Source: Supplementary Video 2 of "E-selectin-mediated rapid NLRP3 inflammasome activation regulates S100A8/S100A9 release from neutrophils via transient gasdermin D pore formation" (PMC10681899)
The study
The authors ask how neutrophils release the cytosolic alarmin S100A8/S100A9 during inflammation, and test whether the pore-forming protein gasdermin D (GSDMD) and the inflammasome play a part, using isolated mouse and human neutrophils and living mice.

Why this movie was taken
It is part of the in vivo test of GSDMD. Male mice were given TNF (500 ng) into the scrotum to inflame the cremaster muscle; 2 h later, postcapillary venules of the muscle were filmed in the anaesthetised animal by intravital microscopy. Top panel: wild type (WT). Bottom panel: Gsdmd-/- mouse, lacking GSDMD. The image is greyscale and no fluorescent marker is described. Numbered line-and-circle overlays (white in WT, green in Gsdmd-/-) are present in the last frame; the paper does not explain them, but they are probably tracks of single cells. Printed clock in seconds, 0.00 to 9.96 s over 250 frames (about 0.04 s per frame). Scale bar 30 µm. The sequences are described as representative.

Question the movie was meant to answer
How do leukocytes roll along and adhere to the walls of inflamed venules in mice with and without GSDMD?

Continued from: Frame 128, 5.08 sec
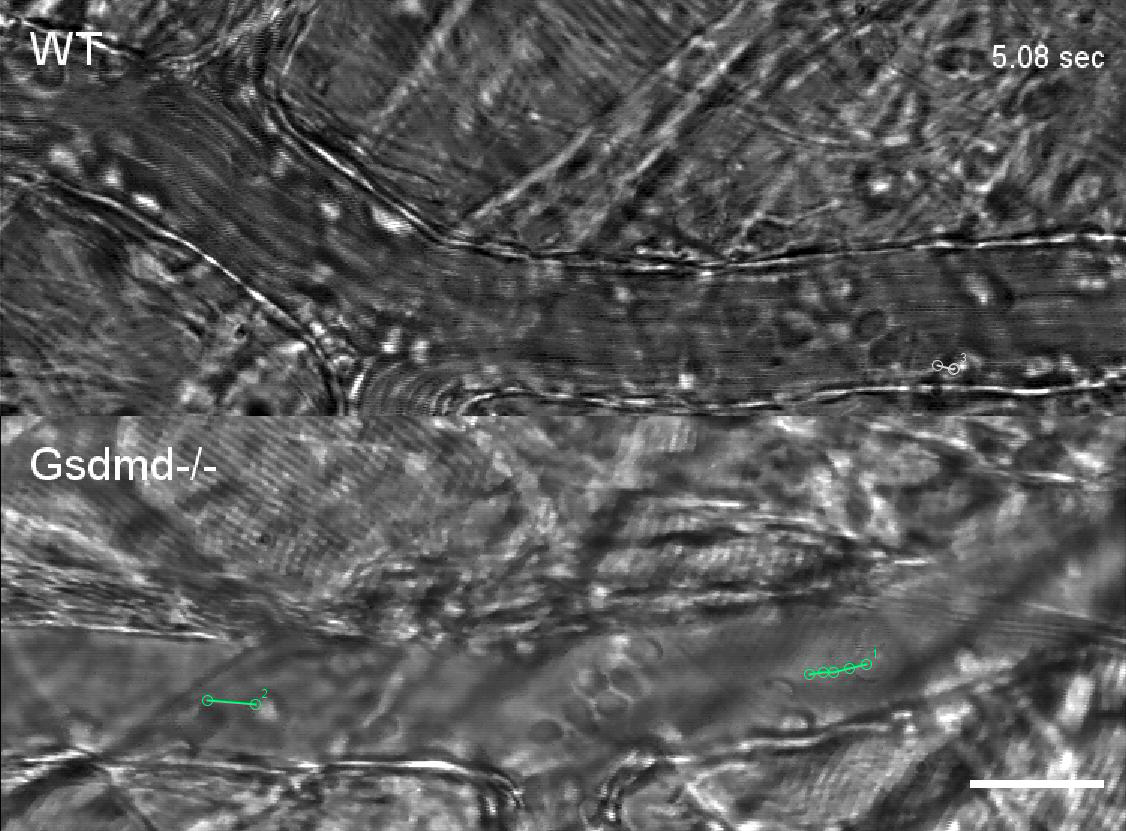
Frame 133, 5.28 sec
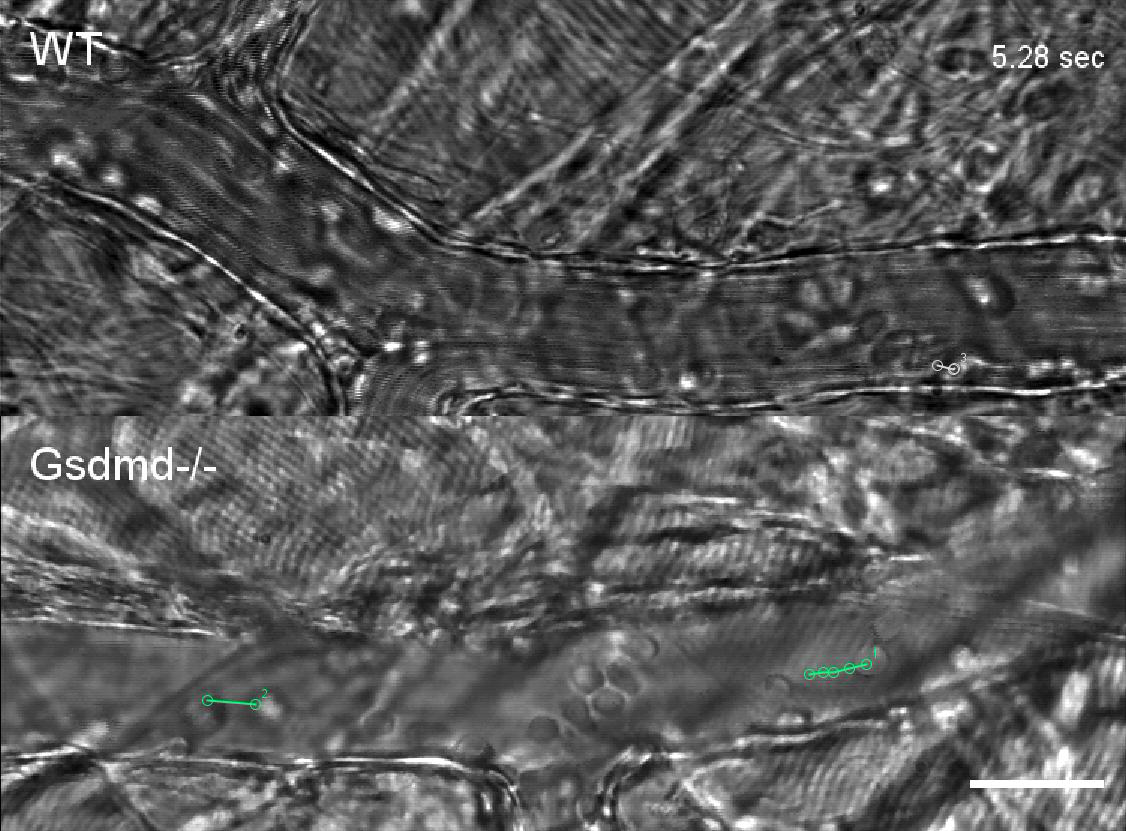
The Gsdmd-/- endothelium loses its brake on one leukocyte, which overtakes its neighbour. The follower that had kept pace with the track 1 cell reappears as a sharp round cell ahead of it, nearer the far wall. It covered about 10 µm between 4.92 and 5.12 s, near 50 µm/s, then slows sharply and rolls on. The track 1 cell barely changes pace. A load-bearing tether breaking, or loss of a cell-to-cell bond, followed by new selectin bonds would produce such a jump. In flow chambers, several tethers breaking close together gave a very large jump (PMC4928115). No tether is visible here. Another round cell lies behind them, between the track 1 cell and the side-branch cluster, and makes no advance. The track 2 cell gains about 1 µm.

In WT, the crowded group now resolves into at least five closely apposed cells. They come and go with focus while the vessel wall and elongated cell stay nearly in place, so these are probably cells already there rather than new recruits. Several look elongated, which could reflect deformation by flow, neighbours or early spreading, but focus prevents a choice. None of the WT cells makes such a jump.

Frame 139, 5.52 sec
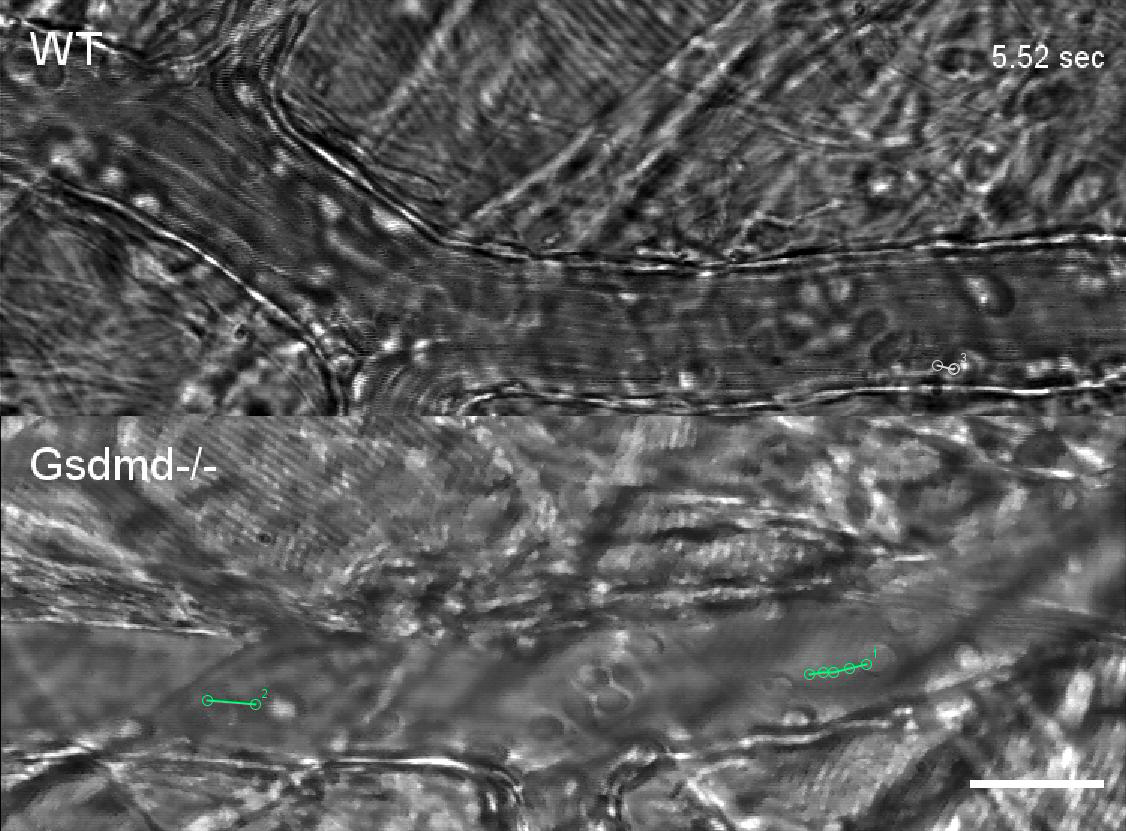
The Gsdmd-/- endothelium keeps leukocytes rolling at unequal speeds while it holds others. The cell that overtook track 1 moves about 3 µm farther ahead in 0.24 s, near 13 µm/s, so it has been caught again after its jump without being slowed to its former pace. The track 2 cell gains about 2 µm toward the side branch, roughly 8 µm/s once the tissue's own shift is allowed for, near its earlier pace and with no sign of the slowing that would precede arrest.

The track 1 cell makes no clear advance. At 3 µm/s, a slow roller would gain only about 0.7 µm, so rolling and a pause look the same here. The round cell behind it has not moved. Just past the side branch, a rounded cell seen in profile against the near wall also stays put, probably adherent.

In WT, the elongated cell and track 3 cell keep their places. The crowded group loses definition without leaving, most likely through focus. Arrest remains the best reading for most of these WT cells, but why some Gsdmd-/- cells roll faster than their neighbours is still open.

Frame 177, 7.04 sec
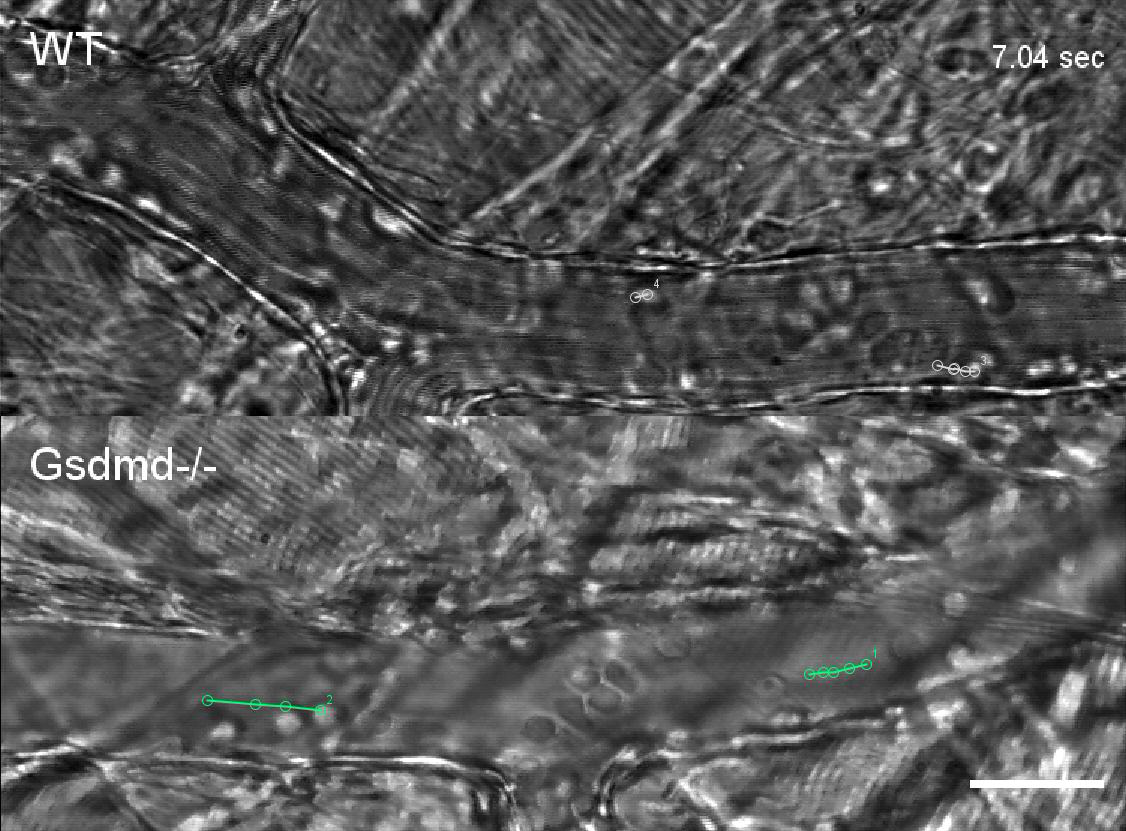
The Gsdmd-/- endothelium releases a leukocyte it had held. A cell at the far-wall edge of the side-branch cluster had shifted by less than 3 µm since the start. It now begins to move at about 6 s and rolls off along the wall, already about 5 µm away. Its integrin bonds may never have been fully activated, or they may have failed. The rest of the cluster stays put.

Track 2's cell rolls about 11 µm in 1.5 s, near 7 µm/s, and two further bright cells roll behind it. Track 1 is not extended, but the pair rolls on beyond its end, the former leader at about 4 µm/s and the overtaker, nearer the far wall, at about 9 µm/s. Fresh selectin bonds are therefore probably replacing broken ones, with varied integrin braking.

In WT, the track 3 cell advances by 2 to 3 µm, at 1.5 to 2 µm/s, visible as a bright profile just ahead of its track. The cell under a new track 4 moves about 6 µm, speeding up to 4 µm/s. The crowded group, elongated cell and junction cells still look arrested.

Slow rolling thus occurs in both venules, while faster rolling and release appear in Gsdmd-/-. Shear remains unmeasured.

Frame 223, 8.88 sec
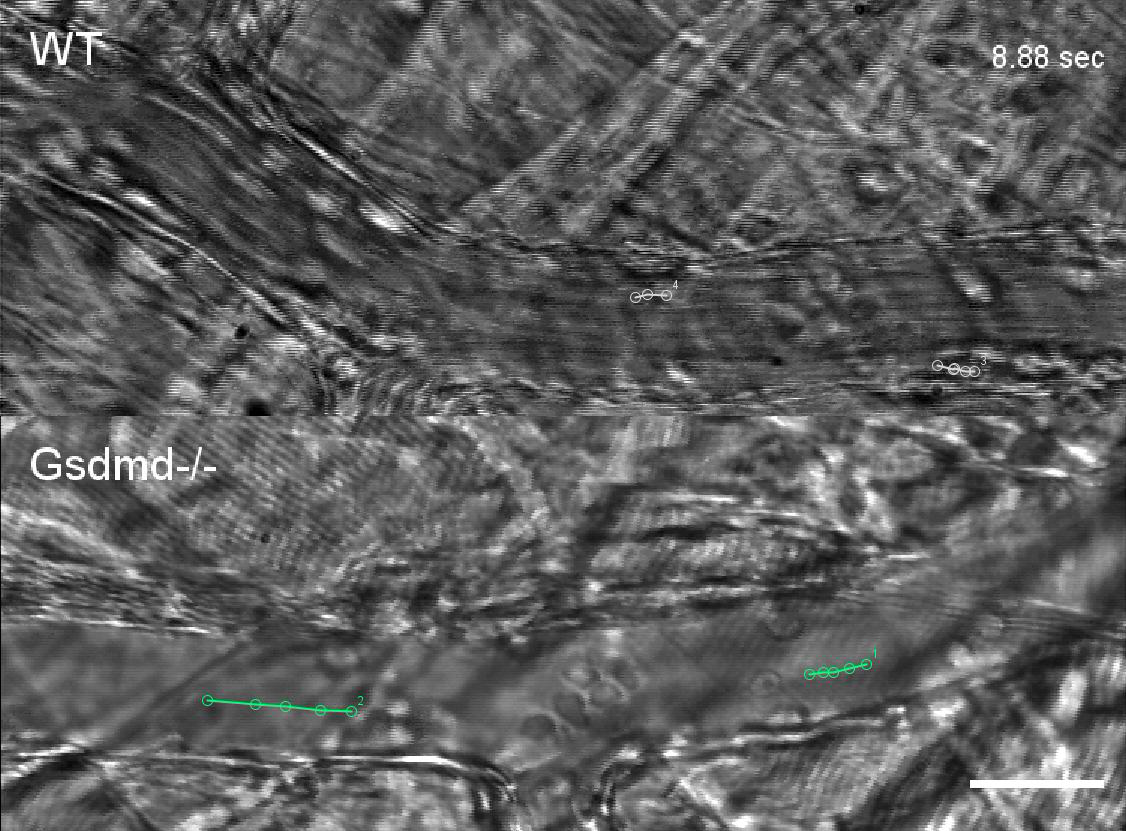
The Gsdmd-/- endothelium keeps some leukocytes bound while others roll past. The cell that left the edge of the cluster travels about 23 µm along the far wall, near 13 µm/s on average, then slows. The track 2 cell also keeps rolling. It covers about 16 µm, near 9 µm/s, although its track receives its last point at 7.84 s, and two more bright cells roll close beside or behind it. The rest of the side-branch cluster and a round cell between it and track 1 hold their places for 1.84 s. At 3 µm/s that round cell would have covered about 5 µm, so it is probably arrested, and arrest does not strictly require GSDMD.

In WT, the track 4 cell gains about 8 µm, roughly 4 µm/s, supporting slow rolling, presumably braked by partly active LFA-1. The track 3 cell creeps at about 1 µm/s, although its track is not extended. A small bright body skims along the far wall past the elongated cell at about 45 µm/s near 8.2 s. It could be a fast-rolling leukocyte or a smaller cell such as a platelet. The junction cells stay beside the wall until another jerk of the muscle carries cells and wall together, which again favours arrest.

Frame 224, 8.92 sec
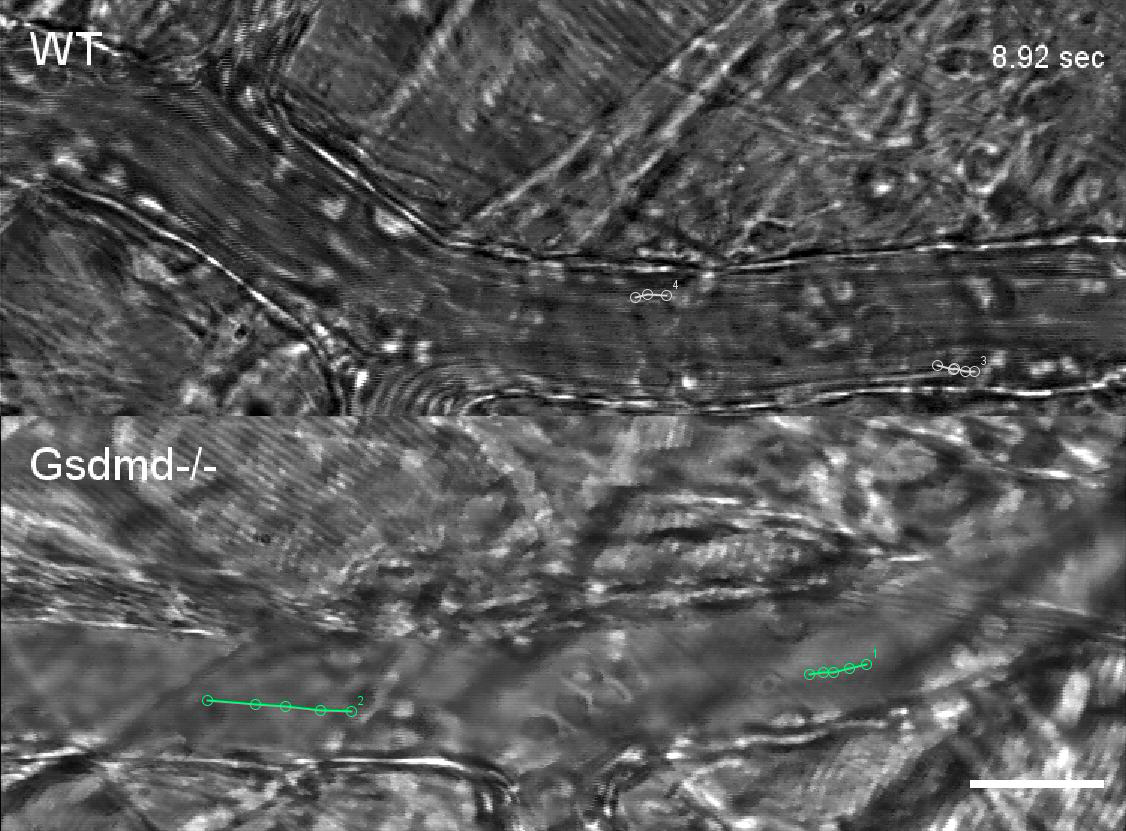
The WT endothelium keeps its leukocytes through the muscle's jerk. Within 0.04 s, the two bright cells near the far wall at the junction and the wall beside them shift about 3 µm in the same general direction, so the tissue carried them. The tearing of the previous frame clears as the movement slows and focus returns. The crowded group then shows again as several apposed round cells, with a row of smaller bright profiles along the near wall by track 3, one of them the slowly rolling cell that track followed. These are probably cells present throughout, since new recruits would be unlikely to fill the same places this quickly. Blood still streams past them, with curved streaks around the side-branch opening.

In Gsdmd-/-, the side-branch cluster keeps its place, and neighbouring cells become fainter through focus rather than obvious release. The three bright leukocytes approaching it, including the track 2 cell, remain in view beyond the end of track 2. Even at 10 µm/s a cell would roll only 0.4 µm here, so the genotype comparison is unchanged.

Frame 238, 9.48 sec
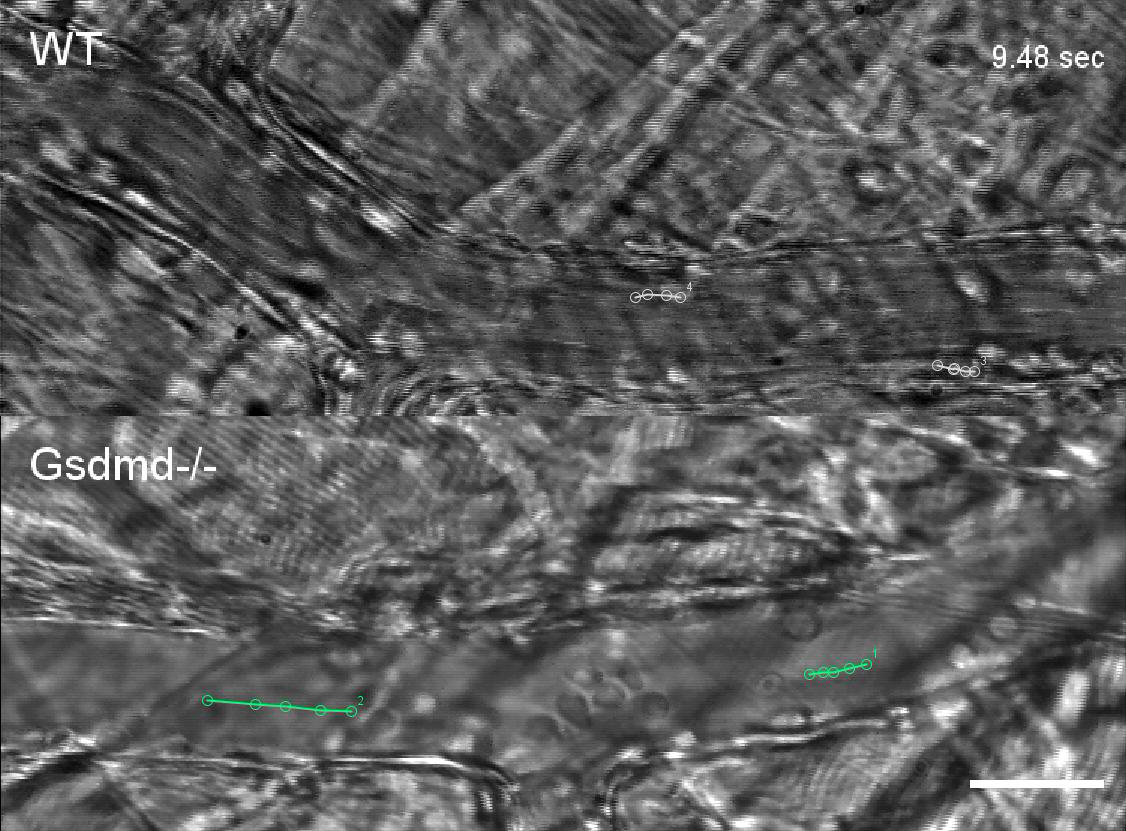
Both venules keep leukocytes rolling, slowly in WT and faster in Gsdmd-/-. In WT, track 4 gains about 3 µm by 9.00 s, making roughly 10 µm in all. Its bright cell, just ahead of the track, moves at about 4 µm/s, close to track 1. Such speeds fit selectin bonds braked by partly active LFA-1, which would mean that slow rolling occurs with or without GSDMD. The junction cells and crowded group stay put until about 9.40 s, when the muscle jerks again and moves cells and wall together, favouring continued arrest.

In Gsdmd-/-, three bright leukocytes close on the side-branch cluster. The track 2 cell, now well beyond the end of its track, covers about 5 to 6 µm, near 10 µm/s. Two others, nearer the near wall, move at roughly 15 and 25 µm/s, and one passes the track 2 cell. The cell that left the cluster has slowed to about 4 to 5 µm/s, so new bonds are braking it again. The cluster stays bound. Cells on the same stretch of endothelium thus roll at several speeds, which points to differences between cells or bonds as well as to flow.

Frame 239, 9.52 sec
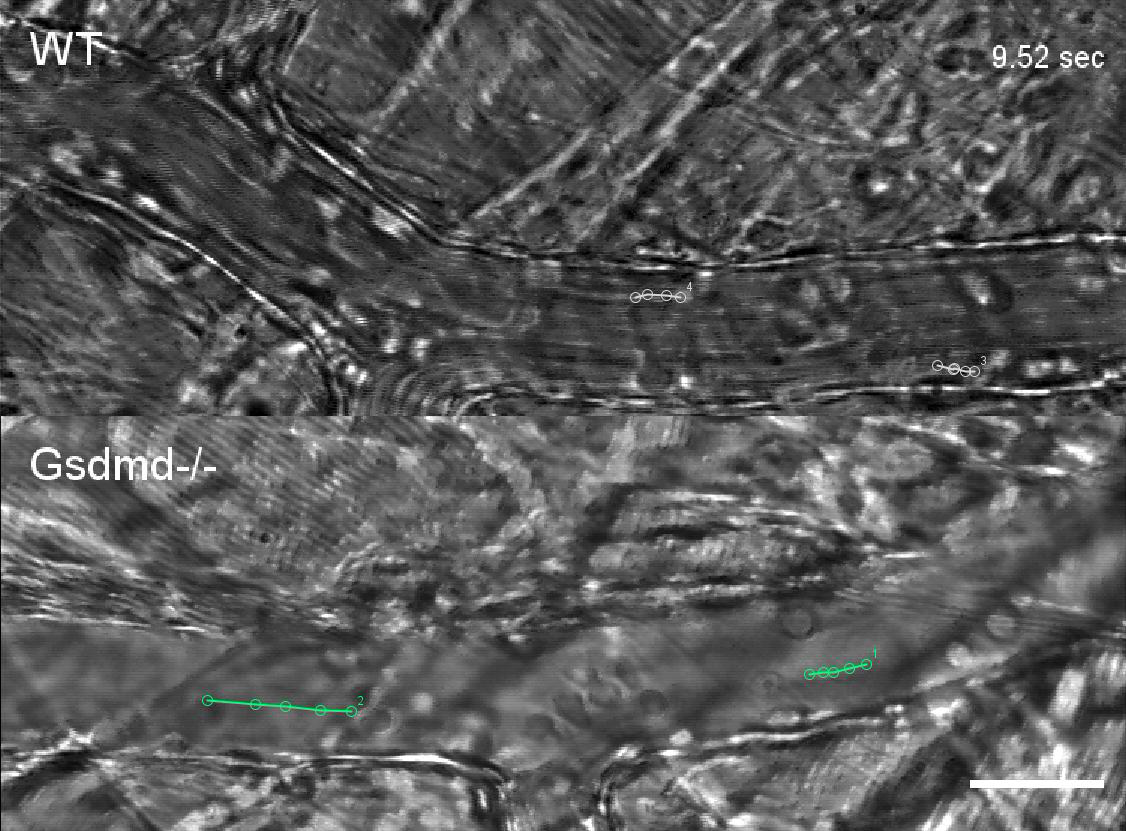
The WT endothelium again keeps its leukocytes as the muscle's jerk settles. In 0.04 s, the cells at the junction shift 2 to 3 µm in the same general direction as the neighbouring wall and muscle fibres, so they are carried by the tissue rather than rolling. As focus returns, the crowded group reappears as apposed rounded cells in its earlier place, and so does the row of bright cells along the near wall beyond track 3. That these cells outlast repeated jerks and continuing flow around the side-branch opening favours integrin-mediated arrest for most of them, although slow rolling is unresolvable over one frame.

In Gsdmd-/-, the side-branch cluster stays bound. The track 2 cell lies about 18 µm beyond the end of its track and has averaged close to 9 µm/s since the last point at 7.84 s, so it has neither arrested nor detached. A faint round profile nearer the track's end has not moved for several seconds and is a different, bound cell. Neither genotype shows a new arrest or release.

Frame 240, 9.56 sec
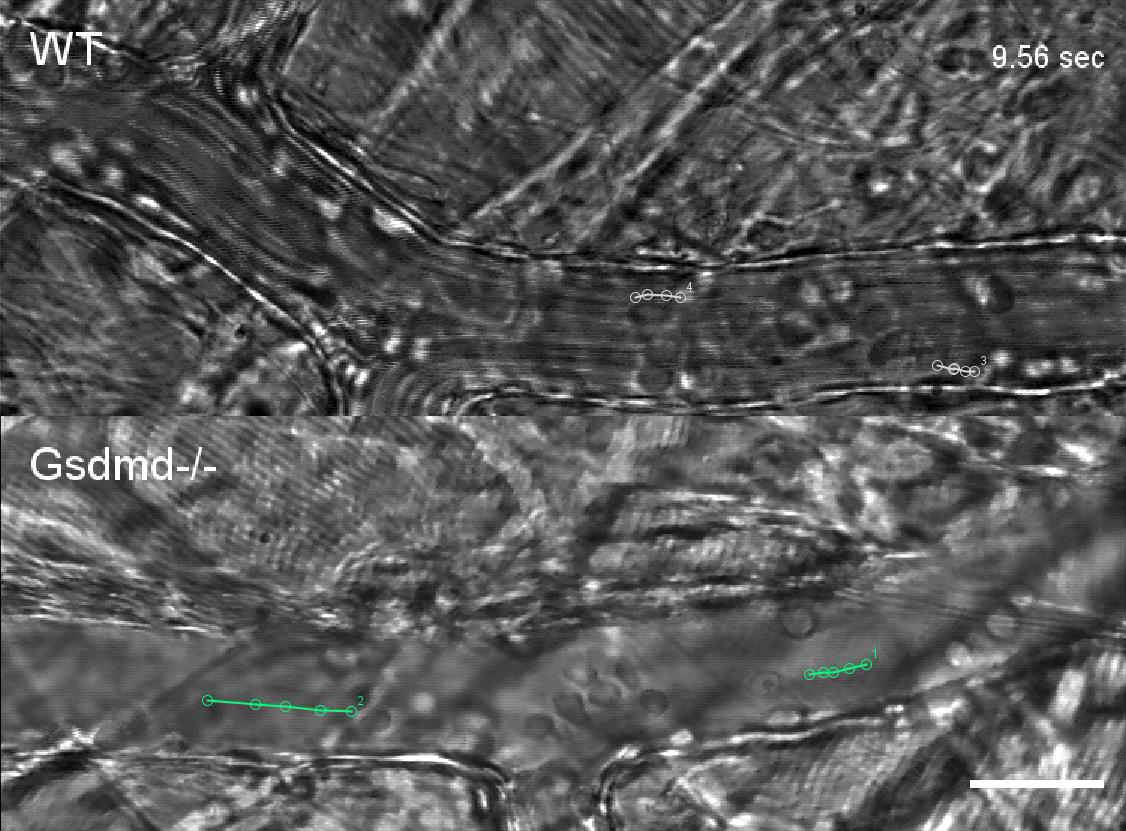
The WT endothelium keeps its leukocytes while blood streams past them. Along both walls of the segment leading into the junction, bright cells stay within about a micrometre of their places. Between them, the lumen fills with sharper streaks that follow the vessel's bend. These are probably red cells crossing many cell lengths during a single exposure, so the wall-side cells hold their places while flow continues. The streaks are clearer than 0.04 s ago, but a passing group of red cells or a small focus change could do that, so they do not show faster flow or higher shear.

The crowded group and the row near track 3 also stay. In Gsdmd-/-, the side-branch cluster and the downstream round cells do not visibly move, and no track lengthens. Slow rolling at 3 to 4 µm/s would add only about 0.15 µm here, so the genotype comparison is unchanged.

